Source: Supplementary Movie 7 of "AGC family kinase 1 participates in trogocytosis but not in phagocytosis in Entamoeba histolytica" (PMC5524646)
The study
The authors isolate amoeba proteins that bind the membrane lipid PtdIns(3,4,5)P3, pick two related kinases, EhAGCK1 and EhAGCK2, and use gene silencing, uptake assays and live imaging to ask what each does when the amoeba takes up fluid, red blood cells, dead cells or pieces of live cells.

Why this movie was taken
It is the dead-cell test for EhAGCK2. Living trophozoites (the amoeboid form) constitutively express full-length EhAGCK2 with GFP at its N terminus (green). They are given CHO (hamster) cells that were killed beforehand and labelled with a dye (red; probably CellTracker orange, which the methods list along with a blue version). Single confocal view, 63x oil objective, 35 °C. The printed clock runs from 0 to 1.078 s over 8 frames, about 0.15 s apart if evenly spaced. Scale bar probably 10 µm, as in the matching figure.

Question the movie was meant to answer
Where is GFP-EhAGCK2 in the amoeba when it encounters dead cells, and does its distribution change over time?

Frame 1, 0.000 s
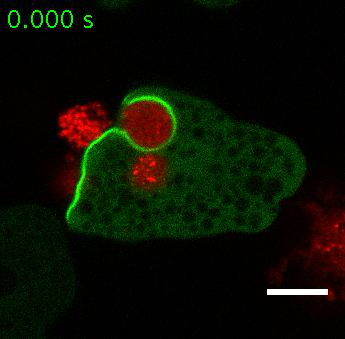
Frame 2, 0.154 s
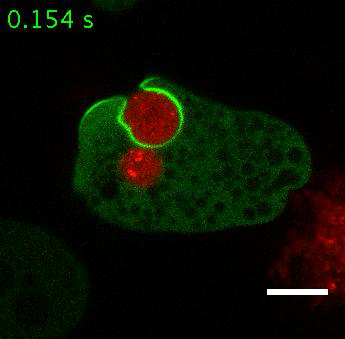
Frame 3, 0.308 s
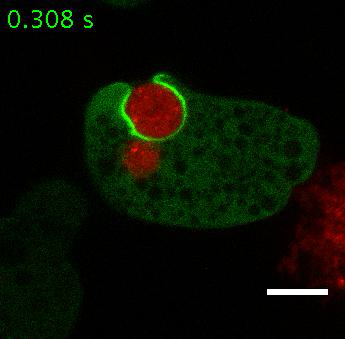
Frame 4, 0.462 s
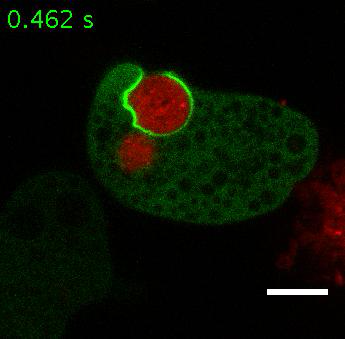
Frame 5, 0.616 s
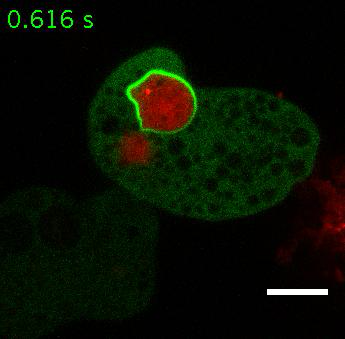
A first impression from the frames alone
A long flat EhAGCK2 domain disappears while the adjoining cup keeps and strengthens its kinase. Seen: in frame 1 a bright, almost straight kinase layer longer than the cup's diameter runs from the cup lip far past the part touching the granular cell. In frame 2 it is gone from its far end and survives as a weaker arc over the lobe crest next to the cup; by frame 3 it has almost vanished. Meanwhile the cup flank rises from about three to five times the cytosol to about six. Inference: the domain may shrink from its far end toward the cup, as if an abandoned or frustrated feeding contact were dismantled and its kinase or PtdIns(3,4,5)P3 signalling reassigned to the productive cup. Alternatively it is a self-organised front domain that only partly depends on contact. A focus change is a real confound because the second cell leaves the plane.

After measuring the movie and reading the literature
Amoeba kinase band fades after prey leaves view
In one amoeba, a long stripe of the kinase EhAGCK2 lying mostly along a second dead cell largely disappears from the imaged plane once that cell leaves it, while the neighbouring feeding cup lengthens at only slightly higher brightness; loss of contact is the simplest reading, and a transfer of kinase to the cup is not supported.

The tests that would decide the cause, a z-stack and controlled removal of one prey, cannot be run on this single-plane movie, and the event is one of one. An amoeba swallowing a round dead cell carries, in the first frame only, a long stripe of GFP-EhAGCK2 along its front: about 120 pixels, near 20 µm, at 4.3 times the cytosol. By frame 3 its excess signal has fallen by 85% while cytosolic GFP is steady, so bleaching and gain are excluded.

Two parts of the first reading need correction. First, the stripe mostly borders prey. Brightening the red channel reveals a blurred red body and fragments beside its lower part. Counting the stripe alone, 78% has red within about 1 µm, against 7% of the remaining front (15 pixels) and none of the back edge. My earlier figure of 94% included the cup and is withdrawn. Second, the cup is not generally strengthened. Its right flank was already at 4.5-5.7 times cytosol; the lower-left flank brightens. Top-decile cup brightness goes from 4.7 to 5.2, and the cup also gains bright membrane.

The simplest reading is contact-linked recruitment: the second cell leaves and most kinase leaves that membrane. The authors report recruitment on contact. In Supplementary Fig. 17b a similar stripe thins and breaks but persists where prey touches, while the cup closes and a third site engages another cell. That argues against the cup drawing kinase away; so does the balance, since more than twice as much in-plane signal is lost as gained (approximate). The EhAGCK1 control montages and movie show no comparable stripe.

Several results go against pure contact. The last 4 µm of the stripe is bright with no red beside it, and the arc left in frame 2 has none. Supplementary Fig. 11b shows bright free edges on a neighbour with no visible prey. A partly self-organised domain therefore stays open, as does a change of focus, since the second cell leaves the plane and the prey section changes size. Dictyostelium forms such lipid domains during fluid uptake and abandons particles.

The clock needs caution: the front shifts about 5.6 µm in one step, implausible in 0.154 s (inference), so no rate is given.

Fig. 8d and Supplementary Fig. 18 print these frames but their scans and arrows concern cup and phagosome; the Fig. 9 schematic draws no second contact. The loss is visible in print but undescribed: a modest single case of a known kind, with mechanism untested.

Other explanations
1. Self-organised front domain, partly contact-independent (about 20%). For: the bare tip and prey-free arc; Supplementary Fig. 11b, a neighbouring amoeba with bright free-edge bands at 9-18 s and 28-34 s and no labelled prey in plane, the first appearing and fading; Supplementary Fig. 17b, a tuft at 3-6 s before prey is seen there. Against: 78% of the frame-1 band is beside red, and the non-band front and back edge are not; unseen prey or amoeba-amoeba contact could explain the free bands.
2. Focus change or rotation as the main cause (about 15%; may contribute to any reading). For: the second cell leaves the plane and the prey section changes. Against: the amoeba's edge, vacuoles and cup stay sharp in frames 1-3. Not excludable in one plane.
3. Active reassignment to, or competition with, the productive cup (about 5%). For: off-cup excess falls as cup excess rises, and the lower-left flank brightens. Against: the right flank was already bright; about 69,000 is lost and about 30,000 gained in plane (approximate); in Supplementary Fig. 17b band, cup and a third site coexist. Part of the band membrane may instead be carried into the lengthening cup flank; untested.
4. Bleaching, saturation or display scaling: rejected.

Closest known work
Nearest: PMC5524646 (source, opened): contact-dependent EhAGCK2 recruitment and loss after closure, with this series printed. Left as new: only the description that a band beside a second prey is lost without its closure, n=1.
PMC3022777 (opened in passages): Dictyostelium cups marked by PtdIns(3,4,5)P3 stall, retract and release particles, one cell alternating between two; same kind of abandoned contact, other organism and marker.
PMC7614961 (opened in passages): Dictyostelium PtdIns(3,4,5)P3 domains that form in fluid uptake, with elimination, splitting and failed closure scored; resembles rival 1.
PMC13117700 (opened in passages): macrophages on two needles suppress competing extensions at opposite locations; resembles rival 3, no kinase or lipid measurement in those passages.
PMC9122207 (opened in passages): EhPTEN1 at the leading edge of cups on dead CHO cells; cites PtdIns(3,4,5)P3 on cups and extended pseudopodia in E. histolytica.
PMC11642994 (opened in passages): biochemistry of both kinases; repeats that they leave once endocytosis completes.

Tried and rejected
A check's 94% as evidence for the band: withdrawn (mixes cup and internal red). A check's 6 px test: uninformative because of its exclusion zone; 9 px gives 56-74%. Replaced by outward sampling with non-band and back-edge comparison. Contour profiles in frames 2-4 of a check cut into the prey and are not used for the cup. The angular profile of a check was mis-centred in some frames; redone. Automatic outlines of the neighbouring amoeba merged or failed, so no neighbour speed is given. Band-to-cup balance does not close. Bleaching, gain and saturation rejected. Searches for a lost PtdIns(3,4,5)P3 domain at an unsuccessful cup beside a successful one found no direct match.

